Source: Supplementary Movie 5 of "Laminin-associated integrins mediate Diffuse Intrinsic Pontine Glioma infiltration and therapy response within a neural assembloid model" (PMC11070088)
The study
The authors grow patient-derived DIPG cells as spheroids, place them on surfaces coated with extracellular matrix proteins or fuse them to human neural organoids, and use shRNA knockdown of integrin subunits (ITGα6, ITGβ1 or ITGαV) to test what these receptors do in adhesion, migration, infiltration and response to therapy.

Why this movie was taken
It is the control of a set of four movies; the other three show one integrin knockdown each. A spheroid of SU-DIPG-XIII-FL cells (from a frontal lobe metastasis) carrying a non-target, scrambled shRNA sits on tissue culture plastic coated with both laminin and fibronectin. Single panel, transmitted light, greyscale, no fluorescent marker; 20X objective. Images were taken every 10 or 20 min for 24 h (145 frames would fit 10 min); no clock is printed. Scale bar 200 µm.

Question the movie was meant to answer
How do the spheroid and its cells behave on this coated surface over a day when no integrin is targeted?

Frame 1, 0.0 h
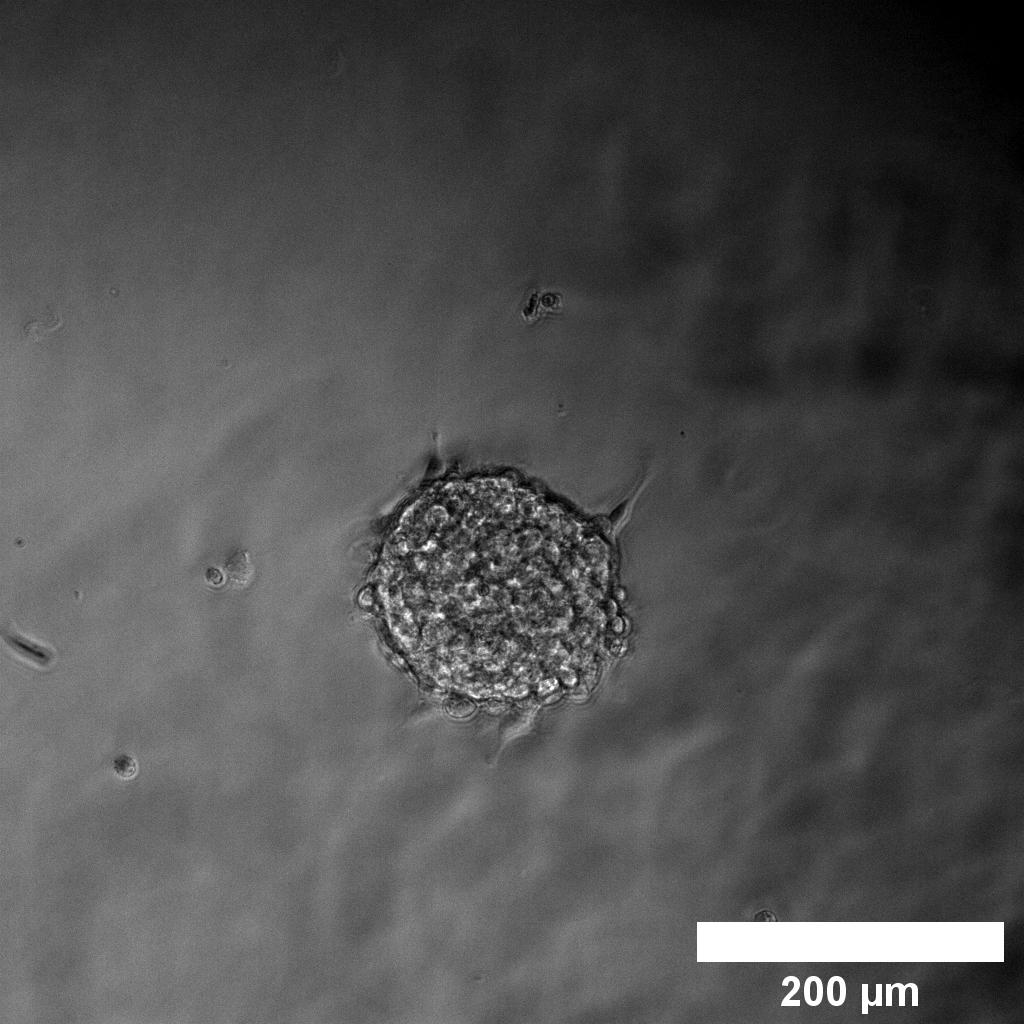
The glioma cells are balanced between two kinds of attachment: to each other, which keeps them packed as a spheroid, and to the laminin and fibronectin beneath them, which could draw them outward. Integrins make the second kind. In other cells, α6β1 binds laminin, while α5β1 and αV integrins bind fibronectin; bound receptors cluster, link to actin through talin and signal through FAK, so that a protrusion can grip, pull and carry the cell forward. The scrambled shRNA should leave all of these receptors in place, so this movie sets the baseline against which loss of α6, β1 or αV can be judged.

At this point cohesion still dominates: the cells form a compact, nearly round mass about 160 µm across, with rounded cells bulging from its surface. Adhesion has nevertheless begun, because a few edge cells already extend thin, tapered processes onto the coating, the longest roughly 40 µm, at several separate places around the rim. The spheroid had therefore probably settled some time before filming began. A few isolated cells or fragments lie apart from it, mostly rounded; one still image cannot show whether they left the spheroid or were carried over at plating. With no label, neither integrins nor their adhesion sites are visible, so their role here is inferred.

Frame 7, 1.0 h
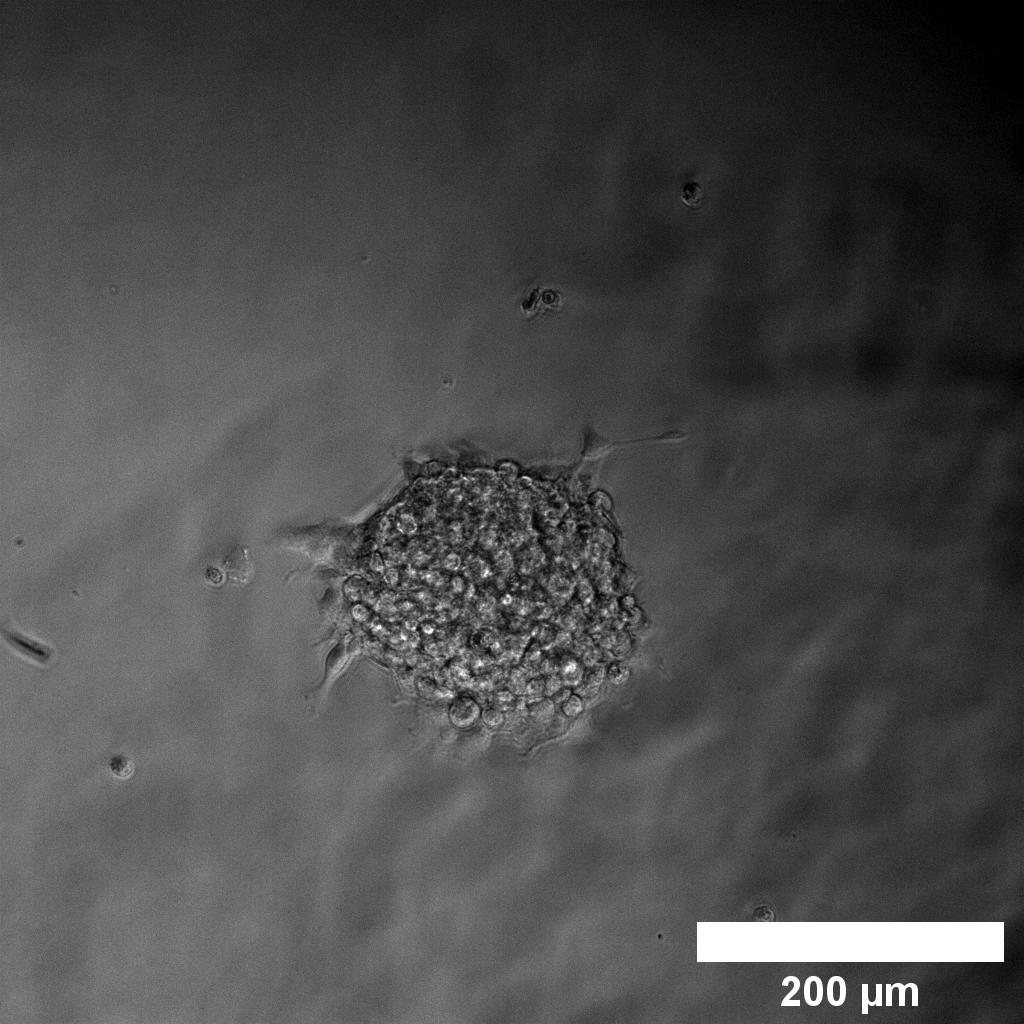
The rim cells are now gripping the coating on several sides, and the balance begins to tip from cohesion toward spreading. On the side facing the isolated pair of cells, short protrusions grow steadily into a broad, tapering group reaching about 50 µm, while a thin lamella fans out beneath the lower rim. Actin polymerisation probably drives these fronts, with new integrin bonds to laminin or fibronectin holding them down.

Attachment is still being tested: the process at the upper right lengthens, shortens, then extends again in a new direction. Its cell now stands just off the rim with a thin process about 60 µm long ending in a small widened tip, though it still appears tethered to the mass.

The spheroid has widened by roughly 10%, and its surface cells look more distinct, consistent with early flattening and loosening, although focus could contribute. A rounded cell drifts in from outside, too fast for crawling, so isolated cells are not necessarily emigrants.

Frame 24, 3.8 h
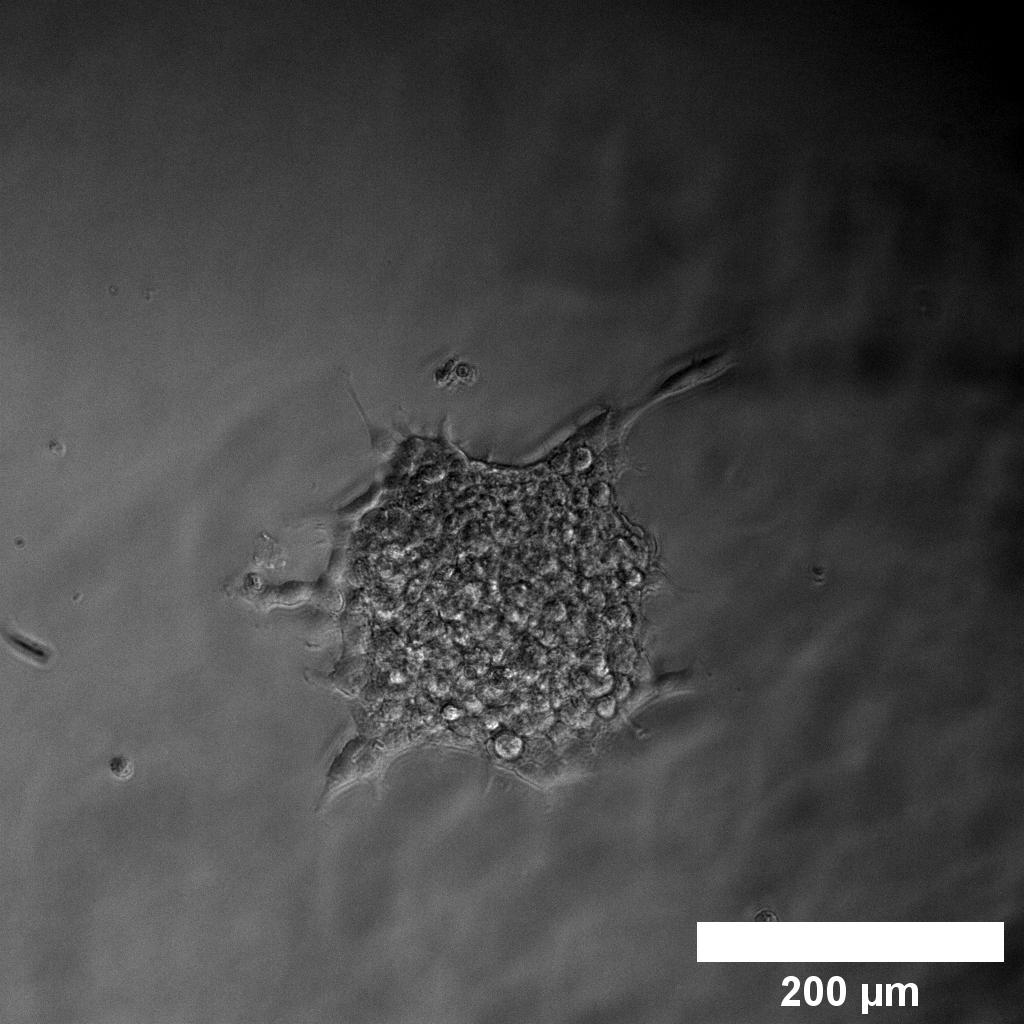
Tension across the spheroid now joins adhesion in shaping it: the glioma cells hold the coating at a few strong anchor points, and the rounded mass is drawn into a polygon. Between two anchors the upper rim becomes a smooth, inward-curving edge that deepens after about 2.8 h, as expected where actomyosin pulls a cohesive margin taut between fixed adhesions. The mass lengthens from about 175 to 210 µm along one axis, too quickly for division to explain, so flattening and spreading are likelier.

A cell body already leaves the rim and comes back. It moves out along the upper-right process, whose tip advances about 20 µm every ten minutes until 2.5 h, and stands about 130 µm from the rim at 3.0 h. It then slides back beside the process and merges with it by 3.5 h, leaving a spindle-shaped body there. The lower-left process extends until about 3.2 h, then collapses by 3.7 h, so long reach does not yet mean firm grip.

The process facing the isolated pair reaches it by 1.5 h, and the pair then shifts roughly 25 µm inward, suggesting that the contact transmits pulling force. A cluster beyond the upper rim comes about 60 µm closer between 3.0 and 3.7 h with no process visibly touching it, so drift can also move outlying bodies. I see no lasting detachment from the spheroid.

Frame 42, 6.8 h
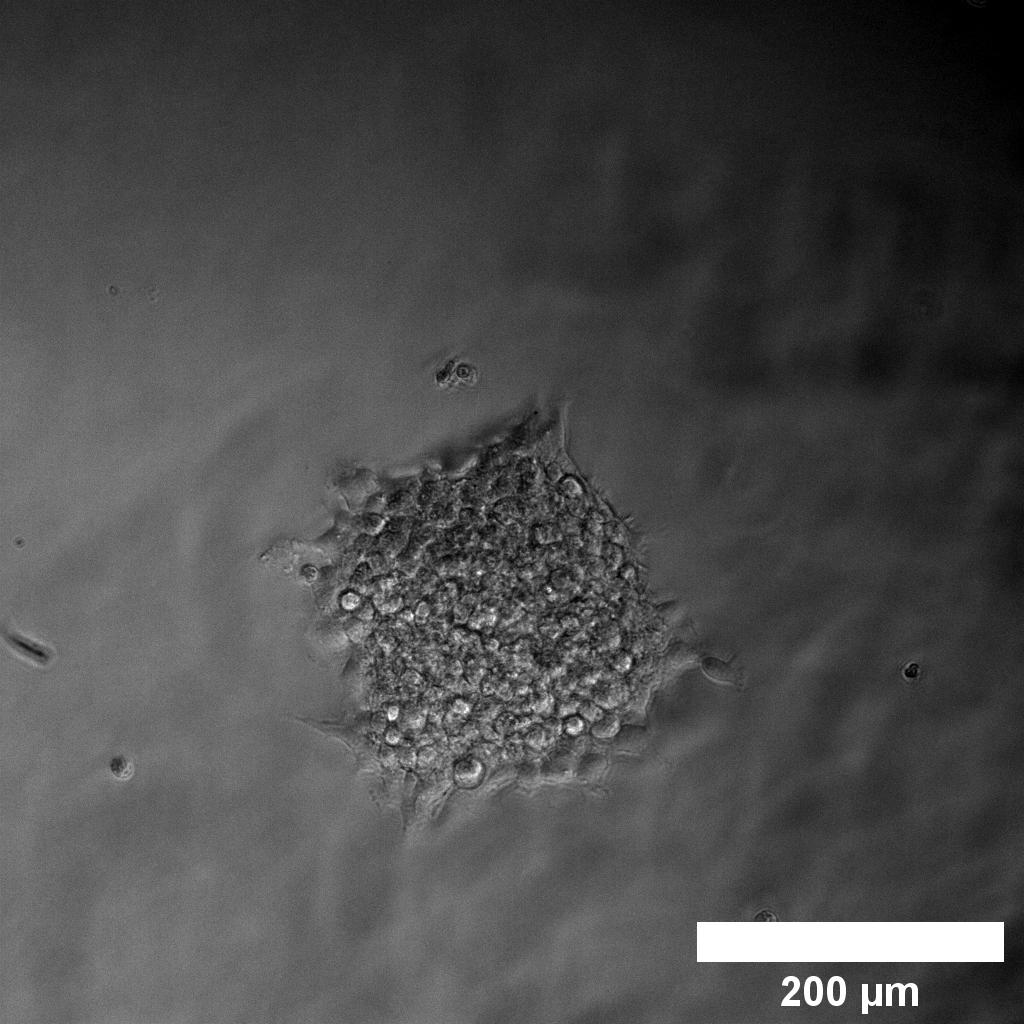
The glioma cells are sending cell bodies out and pulling them back rather than leaving: long outgrowths turn over within an hour or two. At the upper right, a spindle-shaped soma stands well out at 4.7 h, but by 4.8 h it has rounded and only a thread joins it to a thickened base; it recoils along that line and reaches the base by about 5.2 h. The curved margin beside it flattens as that anchor is lost, supporting the idea of tension between adhesions. The lower-left process reaches about 100 µm at 4.5 h, collapses within ten minutes, and new ones form further along the rim.

At the upper left, a thin process lengthens first, then a soma leaves the rim along it at about 5.2 h, gets some 80 µm out and rounds up on a trailing thread by 5.7 h, and rejoins the rim by 6.8 h. The order, process before soma, suggests that a gripped tip lets contractility haul the body outward; when that grip fails, the same contractility acting through the trailing thread probably brings it home. At the left, the rounded member of the isolated pair wavers at the end of its process and ends about 35 µm inward, while its granular partner hardly moves, so the pull does not act on both alike.

Meanwhile the mass widens modestly and a thin skirt spreads at the lower right, where a spindle-shaped cell protrudes, apparently still tethered. I see no lasting escape.

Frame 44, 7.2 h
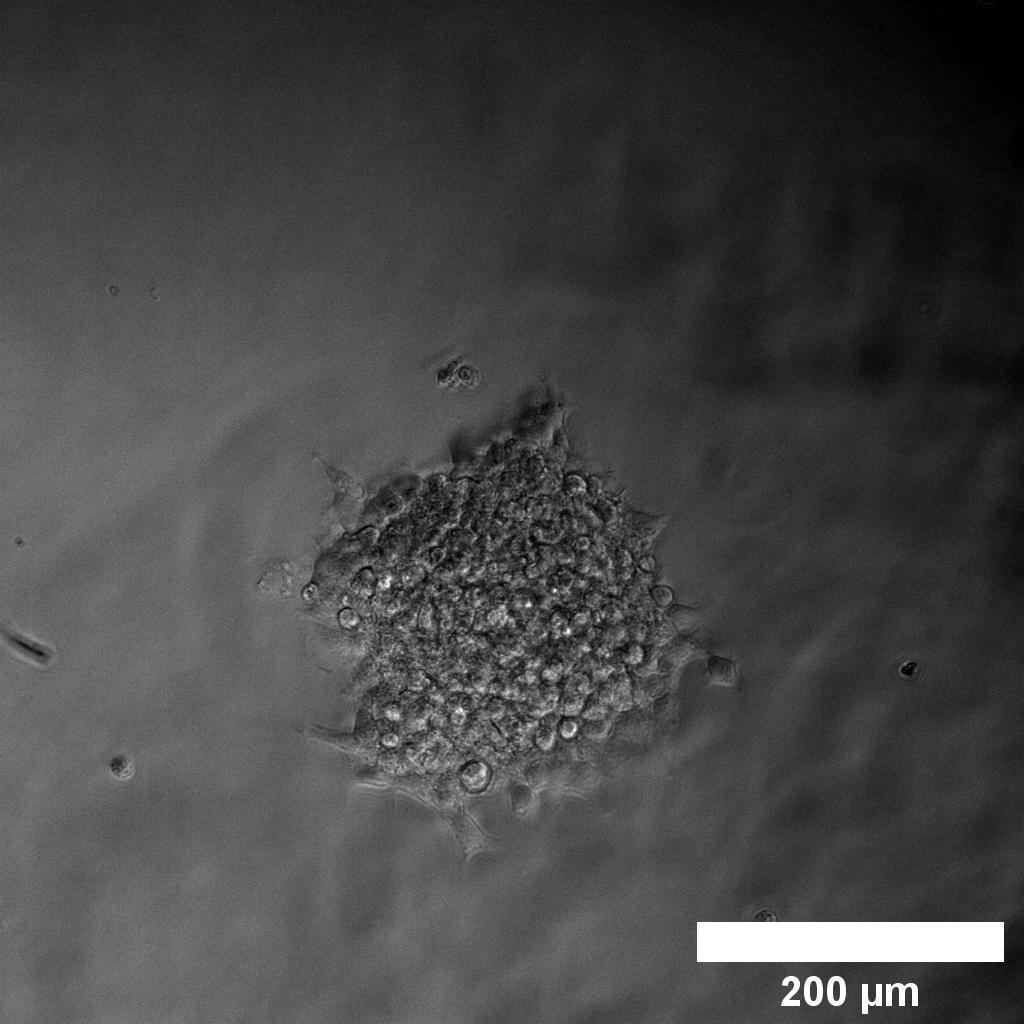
The rim cells are shifting their grip around the spheroid, drawing back in some places while pushing out in others, with no cell clearly leaving. At the upper left, where a cell was pulled home earlier, a cell body again projects about 40 µm, with a pointed tip. The coating there evidently still supports attachment, so that retraction was not a lasting failure to adhere, though I cannot tell whether this is the same cell.

At the lower right, the spindle-shaped cell shortens into a compact block yet stays about as far out, apparently still tethered. It probably lost grip at its ends while keeping some attachment.

Along the lower rim, one process fades as another lengthens beside it, ending in a widened, forked tip that suggests actin-driven probing. The left shoulder bulges outward until it touches the rounded body nearby, which barely moves inward. Here the mass advances to meet it, by spreading or slumping, rather than reeling it in.

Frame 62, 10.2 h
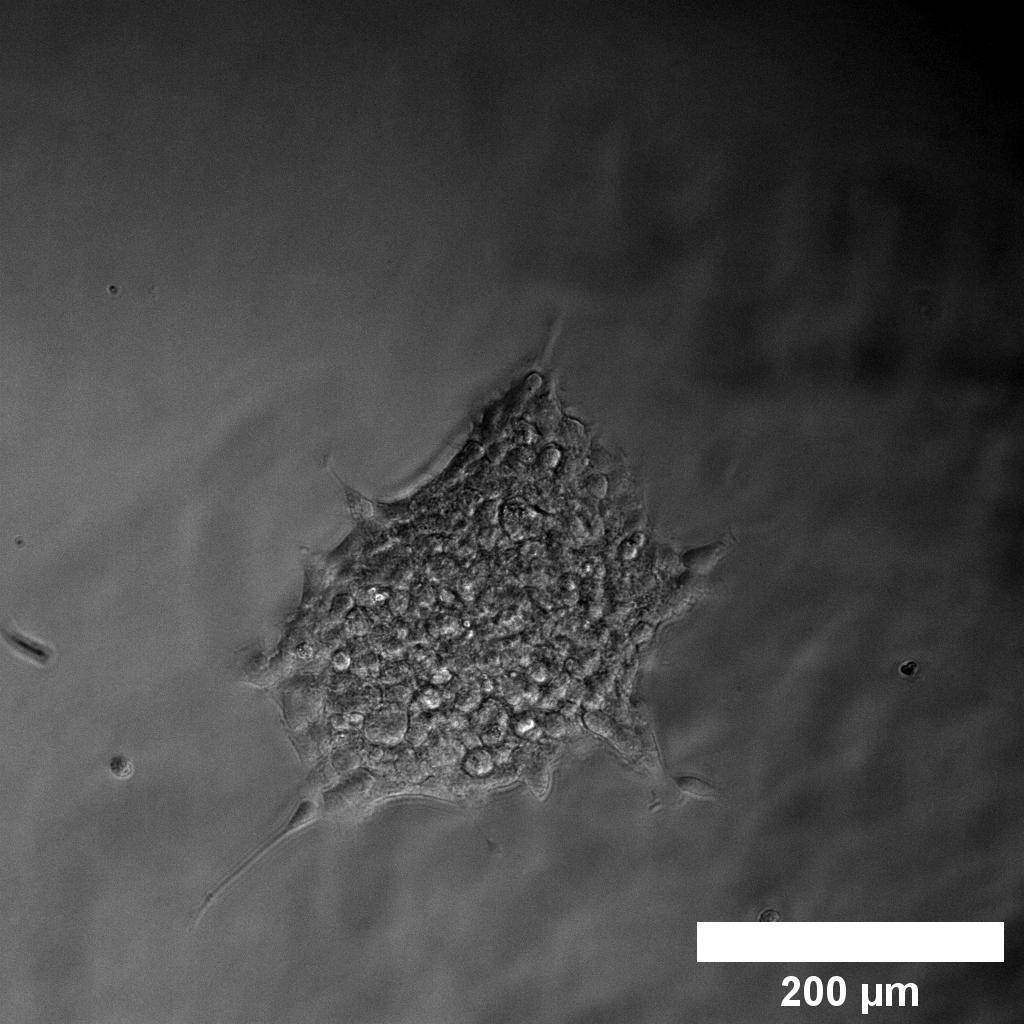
The glioma cells are trading brief probing for longer-held anchors, and the spheroid is being stretched between them. At the lower left, a process emerges by 7.7 h, advances roughly 70 µm between 8.2 and 9.2 h, then slows at about 110 µm without collapsing as earlier ones did. A dark, tapered cell body now sits in its base. This order, leading process first and soma after, resembles the two-step migration of neural progenitors, in which myosin advances the cell body once the tip has gripped. The cell remains tethered, as does a spindle-shaped cell newly out at the lower right.

Between the apex and the upper-left cell, the ragged rim becomes smooth and concave by 10.2 h, again suggesting tension between fixed adhesions. The mass lengthens from about 275 to 315 µm along this stretched axis.

The small cluster beyond the apex holds still until 8.2 h, jumps nearly 40 µm inward by 8.7 h and then merges. Recruitment is therefore visible; lasting escape is not.

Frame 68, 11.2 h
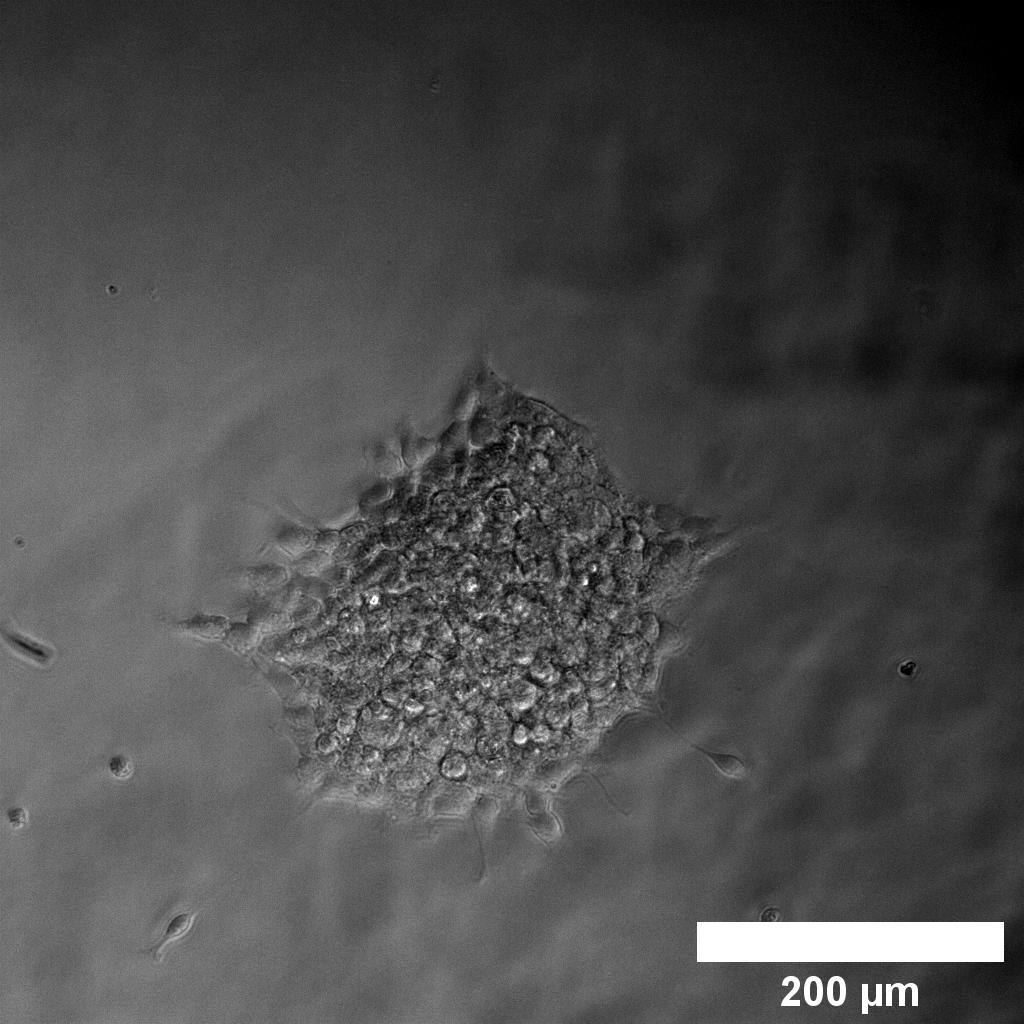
Adhesion finally outcompetes cohesion at one point, and a cell leaves the rim further than any before it. The lower-left cell is still broadly joined to the rim at 10.7 h, but by 10.8 h that broad link has parted. Its soma had been creeping outward in the preceding half hour; it now travels about 25 µm every ten minutes, while its leading tip at first barely moves, and is a compact spindle by 11.2 h. Loss of the rear attachment probably removed a brake, so contractility could draw the soma steadily toward its front grip. A faint line still trails from its rear toward a pointed stub on the rim, so the separation may not be complete.

At the lower right, the broad base beside another spindle-shaped cell withdraws by 10.5 h, leaving the cell well outside the rim with a fine trailing thread, so it may still be tethered.

The concave upper-left margin breaks into separate rounded and elongated cells from 10.5 h while the apex process persists. This probably reflects rim cells loosening and crawling into the bay more than loss of that anchor. They advance leftward, led by a dark, pointed cell. The apex process then shortens and the mass becomes less elongated, as if part of its stretch has relaxed.

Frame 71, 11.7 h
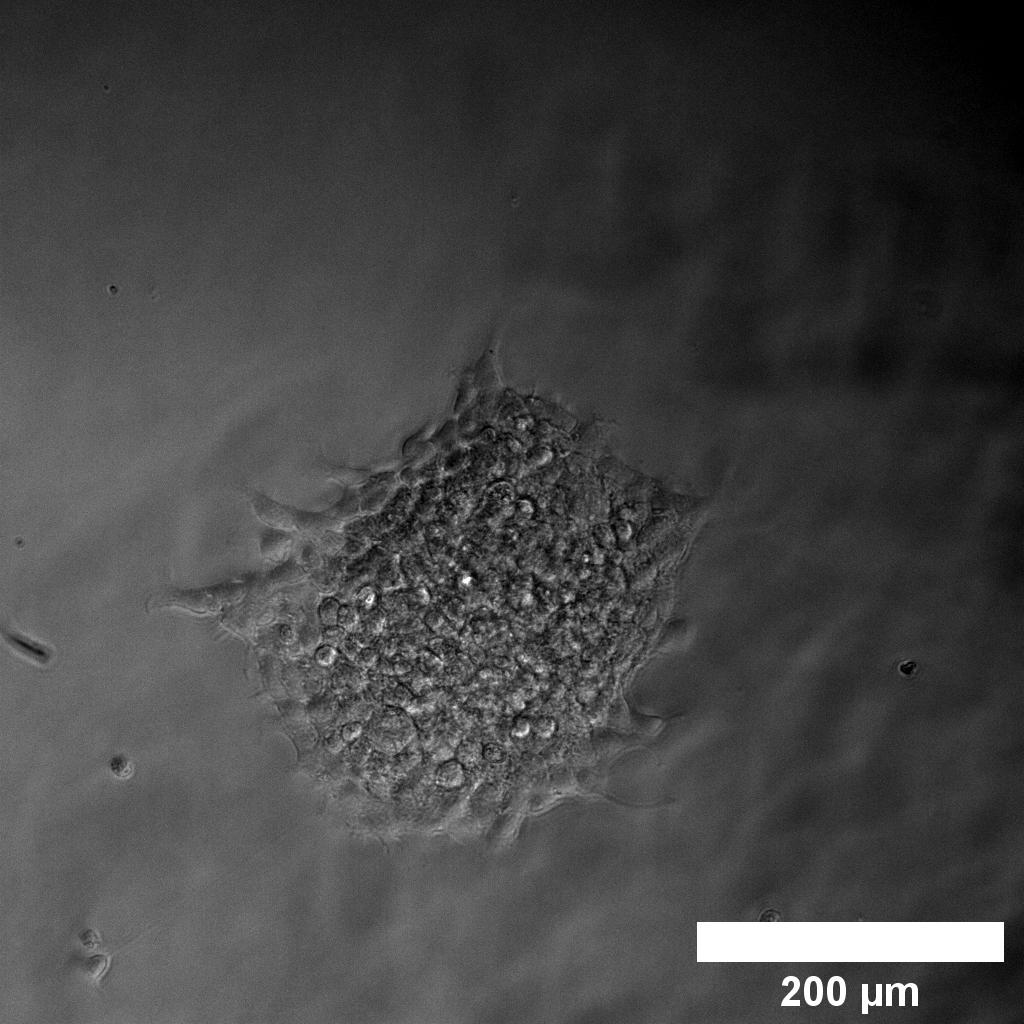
The glioma cells show both outcomes of the contest between anchors: one partial emigrant is pulled home while another stays out on a long trailing thread. At the lower right, the spindle-shaped cell slides back about 30 µm by 11.3 h and another 20 µm by 11.5 h, then halts against the rim. Its trailing thread was therefore probably a working tether; a cell whose front grip fails before its rear is drawn back by actomyosin tension, the reverse of the lower-left departure.

The lower-left cell keeps changing shape and direction, and by 11.7 h a fine straight thread can be followed from it back toward the rim, about 150 µm away. It has lost broad contact with the spheroid but probably not its last link. A rounded cell travels toward it from outside, over 40 µm in the first ten minutes, too fast for ordinary crawling, so drift or a pull through an unseen process is likely. The emigrant then swings toward it, and the two lie together by 11.7 h.

On the spheroid, the right-hand corner process and a briefly extended lower process withdraw, while the left point broadens and re-extends and the apex lengthens. The loosened upper-left cells settle back along a more continuous margin, so their outward advance was partly reversible.

